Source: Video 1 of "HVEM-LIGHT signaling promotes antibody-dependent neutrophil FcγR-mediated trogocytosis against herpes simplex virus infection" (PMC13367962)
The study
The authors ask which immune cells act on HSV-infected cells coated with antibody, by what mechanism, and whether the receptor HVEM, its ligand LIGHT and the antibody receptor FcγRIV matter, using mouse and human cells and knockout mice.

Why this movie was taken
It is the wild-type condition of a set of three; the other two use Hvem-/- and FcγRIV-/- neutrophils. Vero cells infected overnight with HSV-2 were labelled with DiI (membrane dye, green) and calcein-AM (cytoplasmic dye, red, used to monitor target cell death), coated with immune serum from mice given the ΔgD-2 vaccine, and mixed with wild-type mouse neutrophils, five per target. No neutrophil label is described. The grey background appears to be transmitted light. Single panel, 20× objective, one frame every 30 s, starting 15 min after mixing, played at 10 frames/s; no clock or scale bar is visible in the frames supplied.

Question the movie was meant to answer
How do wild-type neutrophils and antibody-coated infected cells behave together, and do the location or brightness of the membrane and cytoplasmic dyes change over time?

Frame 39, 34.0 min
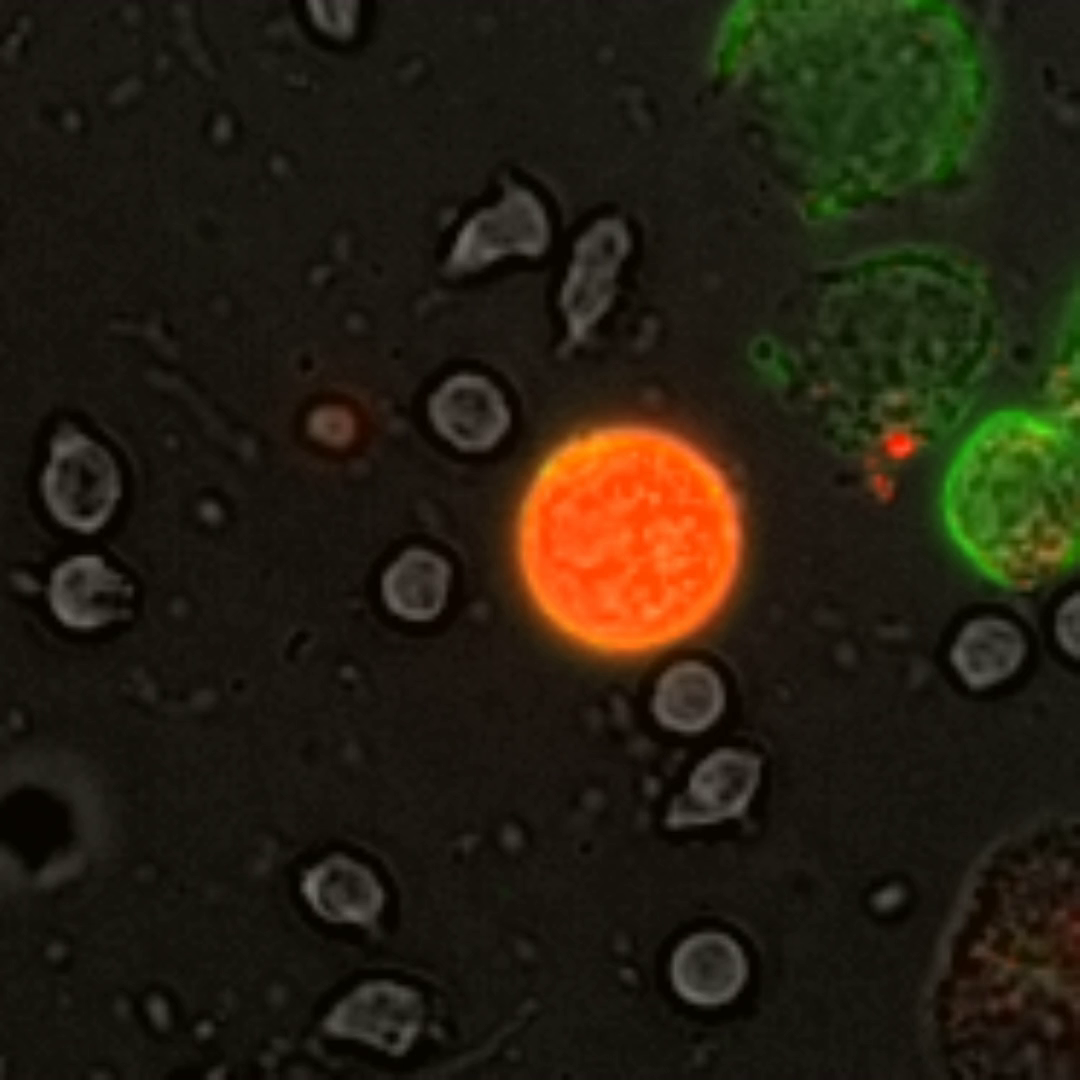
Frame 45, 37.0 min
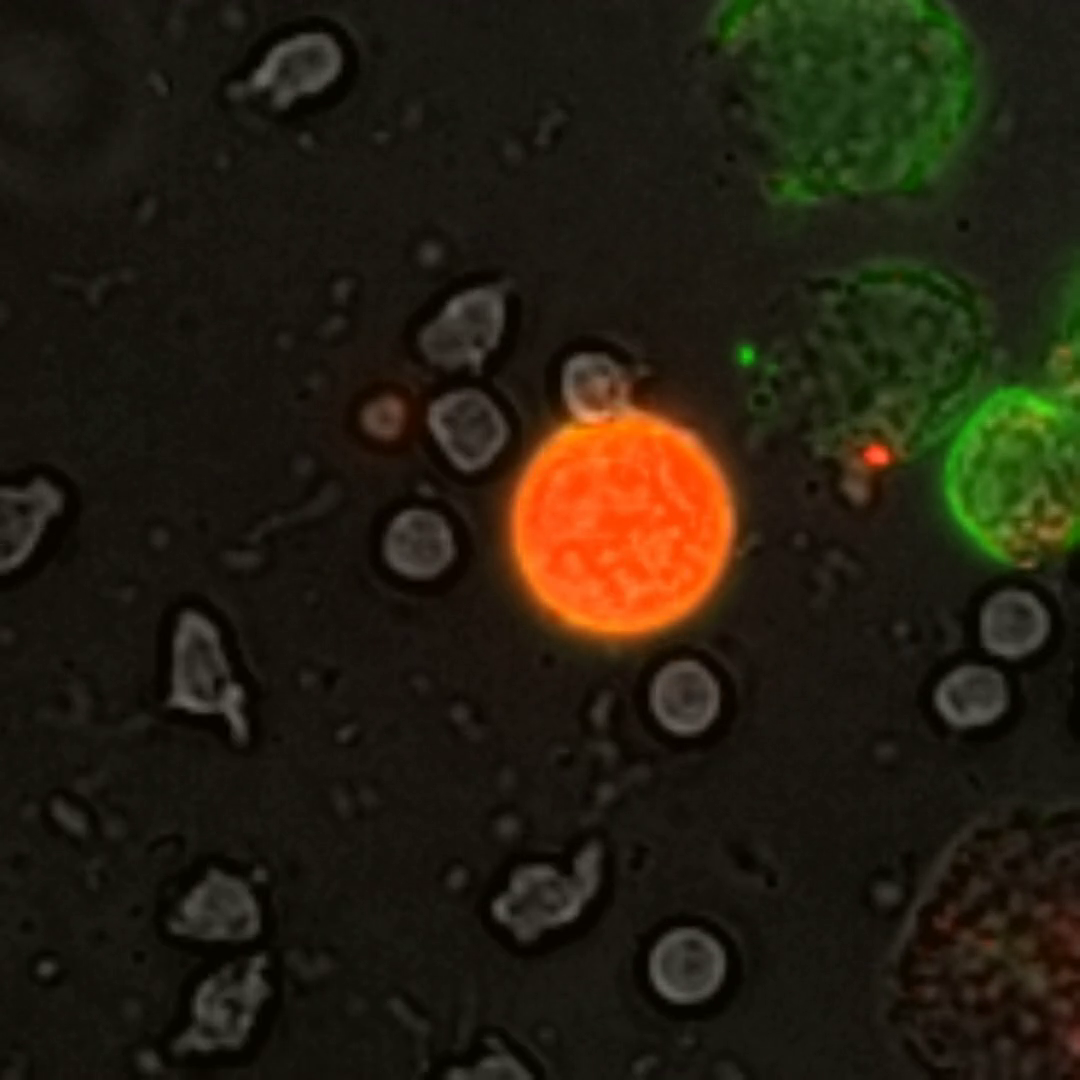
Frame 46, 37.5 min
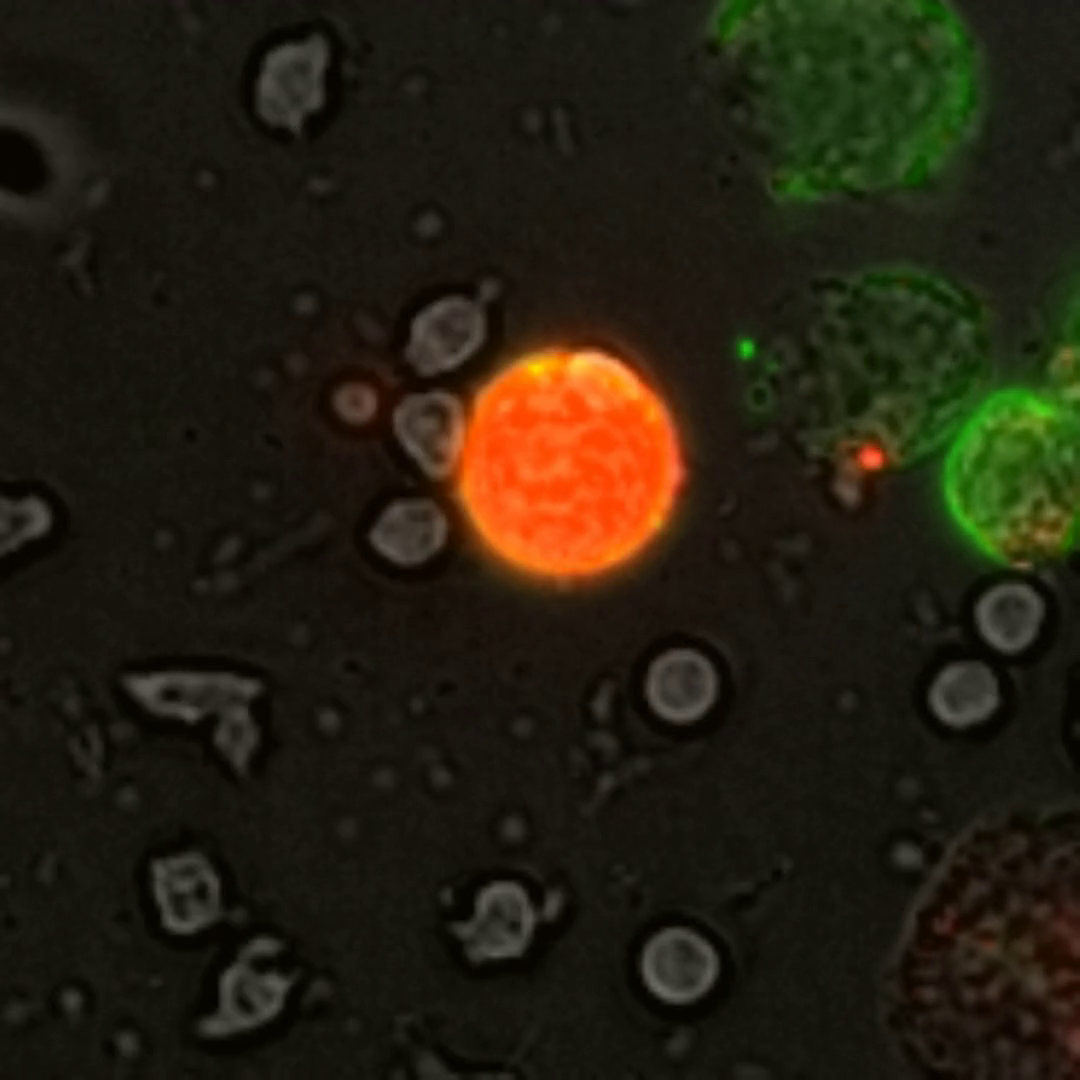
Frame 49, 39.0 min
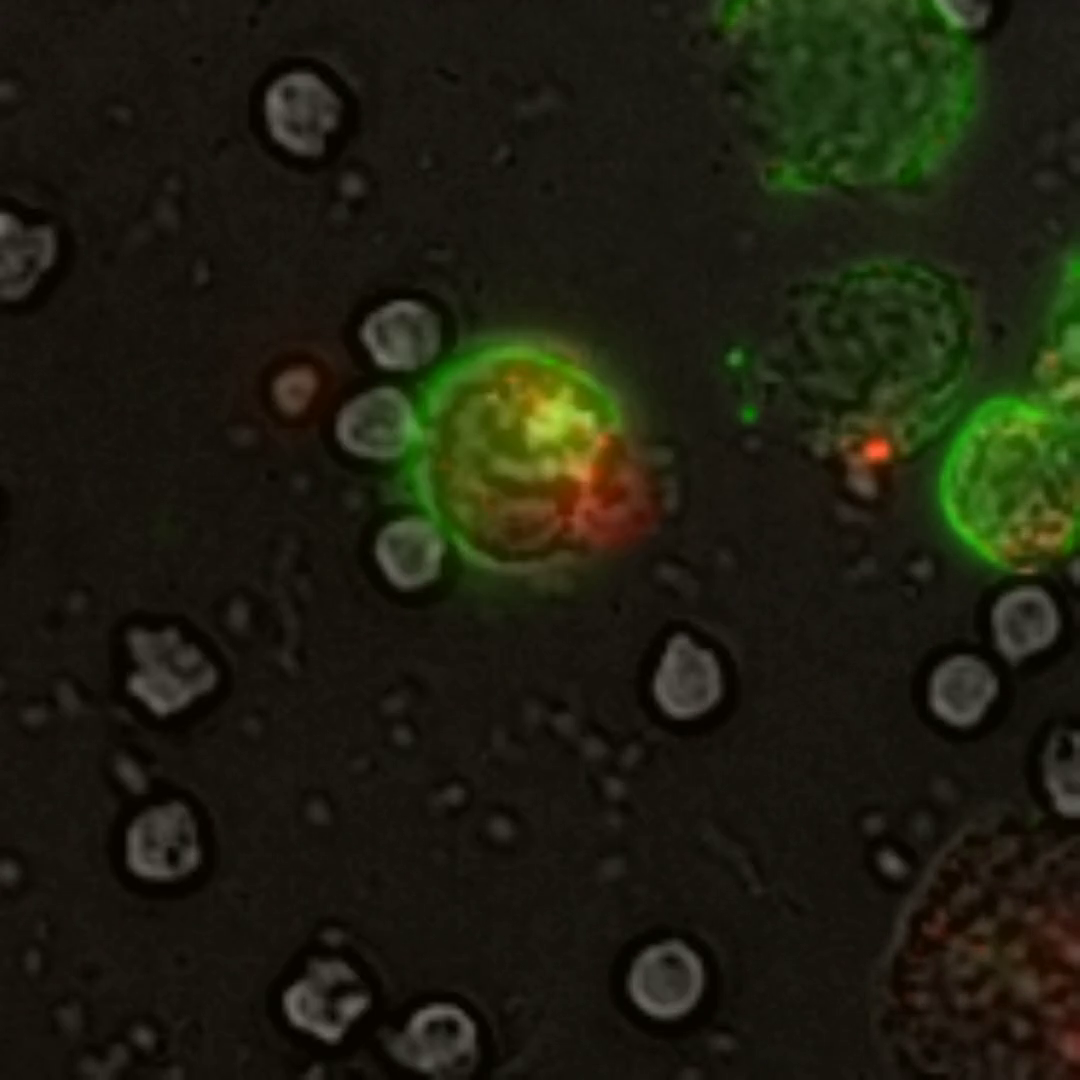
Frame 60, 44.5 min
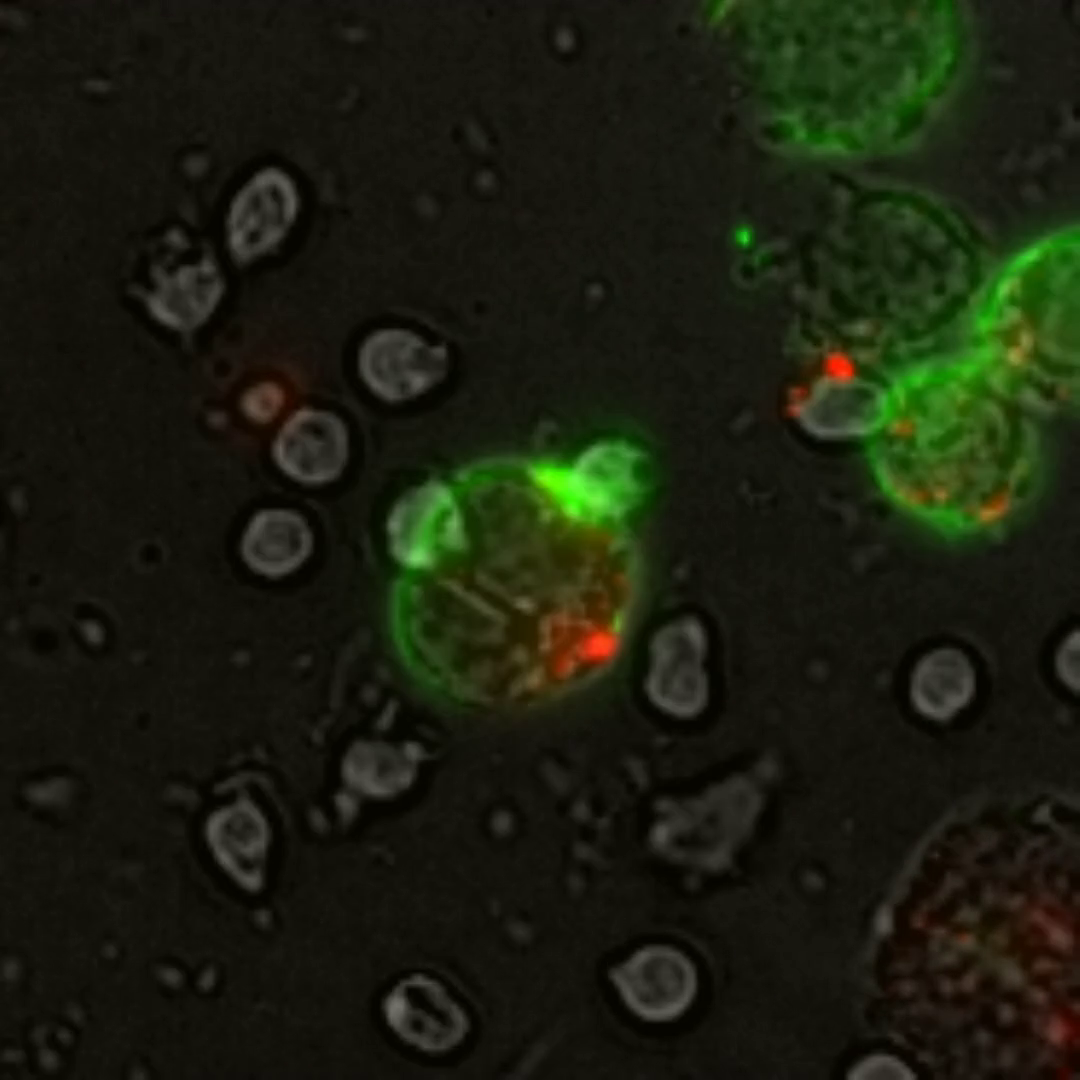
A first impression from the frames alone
The engaging neutrophil passes within the target's outline and emerges loaded with DiI on the side where the cell breached. Frames: the neutrophil touches the upper rim at 37.0 min and is a pale zone inside the outline at 37.5-38.0 min. At 39.0 min a calcein-tinged bulge interrupts the lower-right rim. By 41.5 min a DiI-rich, neutrophil-sized body, probably the same cell, protrudes from about that side. Inference: the neutrophil may have crawled under or over the target, been carried round as it rotated, or indented or partly entered it. A deep invagination or cell-in-cell passage would damage membrane very differently from nibbling at the rim, and would explain how one contact wrapped a neutrophil in DiI within minutes. Entry is the least certain reading; identity across rupture is not proven.

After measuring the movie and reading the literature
Target cell rolls over neutrophil, then bursts
In one event, a neutrophil that seemed to enter a virus-infected cell was more likely overrun by the moving, turning target; when the target burst, some of its membrane dye concentrated on what is probably that same neutrophil, at the edge of the tear.

What cannot be tested comes first. The movie has one focal plane and no neutrophil label, red is saturated over the target, and my numeric focus score failed. Whether the neutrophil was under, over or inside the target is therefore inference, from one event.

The observation itself is real. A neutrophil touches the upper rim of the central target at frame 45 and lies inside its outline at 46-48. Most calcein is lost between 48 and 49, and by 52-56 a DiI-rich, neutrophil-sized body stands at the right edge of the gap. Its step across the rupture is under one cell diameter and no other cell is seen arriving, so it is probably the same neutrophil.

The first reader's wording misplaces the movement. Over frames 45-48 the target moves about 102 px and the neutrophil about 19 px net, without matching drift. The target comes over the neutrophil while turning about 36 degrees clockwise; the rest of the 58 degree change is relative sliding.

Entry is disfavoured, not excluded. Calcein and the DiI rim are intact until frame 49. In Video 2 (Hvem-/-) a neutrophil lies inside a red target's outline and is outside again at frame 210, and that target is still calcein-bright at the end; another overlaps an orange target with calcein unchanged. The orange target did lose calcein about 18 minutes later, so this shows that overlap need not mean entry or immediate rupture, not that contact is harmless. Overlap with rupture and loaded exit occurred in 0 of 2 other movies; Video 3 showed only partial rim overlap in the frames checked.

The DiI result is smaller than it looks. At rupture the total is flat and about 65-90 degrees of rim goes dark, but the share of dye at the neutrophil rises only from 0.09 to 0.10-0.14; control discs hold 0.02-0.085. Some membrane concentrates there. The data do not show that the whole sector went to that cell, or that the neutrophil tore it. Passive collapse, or a DiI-bright patch already present at 40-45, may account for it.

Figure 5D shows this same cell before and after, with the loaded neutrophil arrowed, and omits the interval. Killing by neutrophil trogocytosis is known, as are passage through megakaryocytes and tearing of large fragments by Kupffer cells. What is left as new is a description of one cell's rolling and rupture: a modest new case of a known kind.

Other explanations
1. Deep indentation or a membrane cup without entry, about 22%. For: crescent shape and bright DiI peak at the contact at 45-46 (170, then 218, against 137-142). Against: peak falls to 147-153 at 47-48, the outline stays round, a patch was already there. Not excluded.
2. True entry or cell-in-cell passage, about 8%. For: inside the outline, 0.49 R at rupture. Against: calcein steady and rim gap 0 degrees until frame 49; similar overlap in Video 2 without immediate rupture. Exclusion test not possible.
3. Over the top, about 5%. Against: visual focus only.
4. (Separate question of identity) The DiI-rich body is another neutrophil or a target bleb, about 10%. Against: short step, no incoming cell seen, neutrophil-like texture; the authors arrow it. For: no label, and the object is irregular at 49-51.
5. Rotation alone carries a fixed neutrophil round: partly true, about 36 of 58 degrees over 45-48.
6. DiI redistribution is passive collapse of burst membrane, or carry-over of the earlier bright patch. Not excluded and possibly sufficient.

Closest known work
Nearest: PMC13367962 (source, opened): the same cell, before and after. Left as new: only the description of the interval between, in one cell.
PMC5815619 (passages opened): neutrophils trogocytose and kill Trichomonas, 4D imaging, usually 3-6 neutrophils, mostly 5-12 min from first bite to death. Same: membrane transfer and target death. Differs: transfer clearly precedes death there; here the local DiI rise is seen only at rupture.
PMC9319280 (review, passages opened): trogoptosis, with suggested integrin-dependent mechanical disruption. Same class; no passage described in passages read.
PMC6494422 (passages opened): neutrophils pass through megakaryocytes in minutes and can carry membrane out. True passage with confocal proof, which this movie lacks.
PMC5585239 (passages opened): Kupffer cells rip large fragments from antibody-coated cells crawling over them. Different cells; fragments are shown torn, here not.

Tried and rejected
Stage drift or repeated frames: rejected. Calcein dip as a test of entry: unusable, red saturated. New DiI gained at rupture: rejected, total flat. My earlier claim that a whole rim sector gathered on the neutrophil: withdrawn after measuring the local share; bright-pixel fraction (0.06 to 0.14-0.20, but 0.08 at frame 58) overstated it. Numeric focus score: failed as a test. Circle fit at frame 50: not used. Video 2 comparison of hot DiI at its rupture: uninterpretable, that target is out of focus at 205-209 and the window changes at 210. Automated neutrophil positions in Video 2 at 206-209: unreliable, images used.

